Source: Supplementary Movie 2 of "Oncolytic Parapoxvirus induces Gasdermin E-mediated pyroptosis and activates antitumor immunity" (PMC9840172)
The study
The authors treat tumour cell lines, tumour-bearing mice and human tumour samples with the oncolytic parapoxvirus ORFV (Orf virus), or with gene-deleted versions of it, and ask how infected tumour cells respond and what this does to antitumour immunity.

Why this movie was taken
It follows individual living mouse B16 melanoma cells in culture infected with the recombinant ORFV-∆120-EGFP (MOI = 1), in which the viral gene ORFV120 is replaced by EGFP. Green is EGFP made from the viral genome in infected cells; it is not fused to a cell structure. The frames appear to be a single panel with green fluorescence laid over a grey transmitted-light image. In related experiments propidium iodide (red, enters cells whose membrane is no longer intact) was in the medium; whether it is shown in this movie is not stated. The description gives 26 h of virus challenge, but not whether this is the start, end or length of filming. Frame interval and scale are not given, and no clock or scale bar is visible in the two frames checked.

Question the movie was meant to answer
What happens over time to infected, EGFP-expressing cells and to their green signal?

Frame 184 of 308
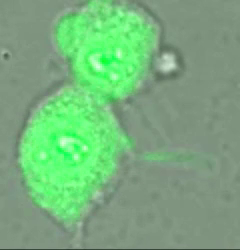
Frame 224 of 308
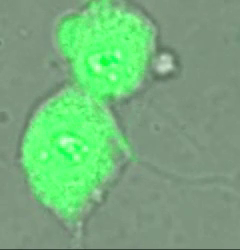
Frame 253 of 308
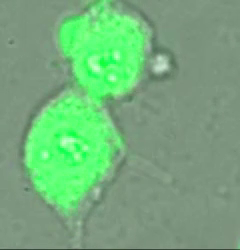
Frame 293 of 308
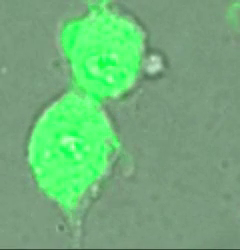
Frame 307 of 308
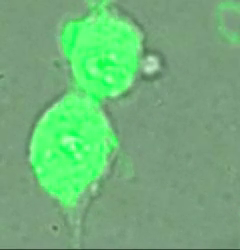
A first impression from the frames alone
Both infected cells gain and retain EGFP while contracting, rather than fading as leaky cells should. Seen: cytoplasm in both cells brightens over a steady background (about 13–20% between frames 187 and 231, from the notes) while both bodies slowly draw in. Neither balloons, ruptures or visibly fades by frame 307. Known: soluble EGFP should escape through large membrane lesions. The movie's description expects leakage and fading, so these two cells do not plainly show it. Inference: viral expression may outpace slow loss, cytoplasm may concentrate through water loss, or a contractile phase may precede permeabilisation. Late saturation could hide loss inside the bodies.

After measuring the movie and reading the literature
Infected cells tighten and brighten, not fade
In a movie offered as evidence that virus-infected tumour cells leak their green protein and dim, both of the two cells filmed instead shrink and grow brighter until the picture saturates, most simply because the same protein is packed into a rounder cell.

What cannot be tested comes first. The file has no separate PI channel, z-stack, clock or unsaturated data, and no second EGFP movie. Membrane integrity and the cause of the brightening are therefore inferred, and the count is two cells in one movie.

Supplementary Movie 2 is cited as showing that ORFV-∆120-EGFP-infected B16 cells leak EGFP and dim. Both filmed cells (2 of 2) do otherwise. In frames 186-243, which contain no setting step, dim cytoplasm brightens 16.4% and 17.8% while outlines shrink 6.1% and 9.5%. By frame 308 the outlines have lost 23% and 27%. Neither cell balloons or becomes a ghost.

Not every measure agrees. Of eight small patches, five rise clearly, one weakly, one is saturated and flat, and one near the upper cell's retreating edge falls 80%. After frame 249 clipped total green falls 9% and 16%, although dim cytoplasm still rises 9-10%. Saturation reaches 72% and 82%, a setting changes at 247-249, and background green rises across the field. Loss of EGFP in that last stretch can be neither shown nor excluded.

Both cells' brightness also jumps together at several points, so the whole movie is not a biological time course. Reversed playback, which would rescue the legend, is unlikely: two of two clear mid-scan switches run in the same order as in Movie 1, whose direction is fixed by PI accumulation, if scan orientation is equal.

The simplest reading is rounding. Brightness scales with area with slopes of -1.67 and -1.61, near the -1.5 expected for a fixed amount in a proportionally shrinking body, and clipped total changes only +5.4% and +0.1%. Clipping biases both tests, so new viral synthesis, or slow leakage balanced by synthesis, remains possible. 'Not visibly fading' is seen; 'sealed' is not.

The paper does not report this trend. Its 26 h panel shows mostly dim, PI-positive cells beside a few very bright ones, and its flow data leave about 48% of treated B16 cells 7-AAD negative. The filmed pair may simply be in an earlier or non-lytic state. The nearest opened paper shows vaccinia-GFP cells contracting while GFP rises; what is left as new is the example in ORFV-infected B16. The practical point is narrow: as supplied, this movie does not show the dimming it is cited for. That does not contradict the paper's separate Fig. 5a, PI and LDH evidence.

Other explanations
1. Continued viral EGFP synthesis dominates: about 20%. FOR: VACV-GFP cells show it; clipped totals are lower bounds, upper +5.4%. AGAINST: lower total +0.1%, slopes near fixed amount.
2. Setting, focus or overlay change as main cause within 186-243: about 10%. FOR: several steps elsewhere. AGAINST: smooth 18-image trend, background flat to about 237, shrinkage also visible in transmitted light. It does explain much of the whole-movie brightness history.
3. Net leakage hidden by saturation or masked by synthesis: about 7% before 246; cannot be judged after that. FOR: clipped totals fall after 249 and medium-wide green rises. AGAINST: unsaturated cytoplasm rises before 246; no ballooning or ghosting. The late background may come from other cells or a display offset.
4. Movie reversed: about 3%. AGAINST: in 2 of 2 clear mid-scan switches (frames 85, 144) the bottom already has the later setting, as in 2 of 2 in forward-running Movie 1 (frames 57, 181). Assumes equal scan orientation. The partial change at 181-183 is ambiguous.

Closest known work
PMC6249643 (opened), nearest: HeLa infected with vaccinia early/late GFP, filmed for 8 h; GFP rises while cells round, contract and later bleb. Same: poxvirus-encoded GFP brightens in contracting cells. Differs: vaccinia, HeLa, early. Left as new: only the example in ORFV-infected B16 (2 cells) and its conflict with the source movie's legend.
PMC5425256 (opened): vaccinia F11/RhoC-ROCK contraction, maximal about 3 h 40 min, then respreading; whether ORFV does this was not checked.
PMC5216131 (opened): GSDME (DFNA5) cells bleb first and balloon later, including after VSV; no viral EGFP brightening in passages read.
PMC9840172 (source, opened): states the opposite trend.
PMC3877188, PMC2794559, PMC9776948: search entries only, not opened.

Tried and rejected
Reversed playback: rejected. Whole-movie brightening as biology: rejected because of setting steps. Fall in clipped total after 249 as leakage: neither accepted nor excluded. The earlier 18-19% figure to frame 246: dropped, outlier frame. Texture-based area: failed segmentation. First segmentation script crashed, redone. Red minus blue as a PI test: dominated by colour conversion.

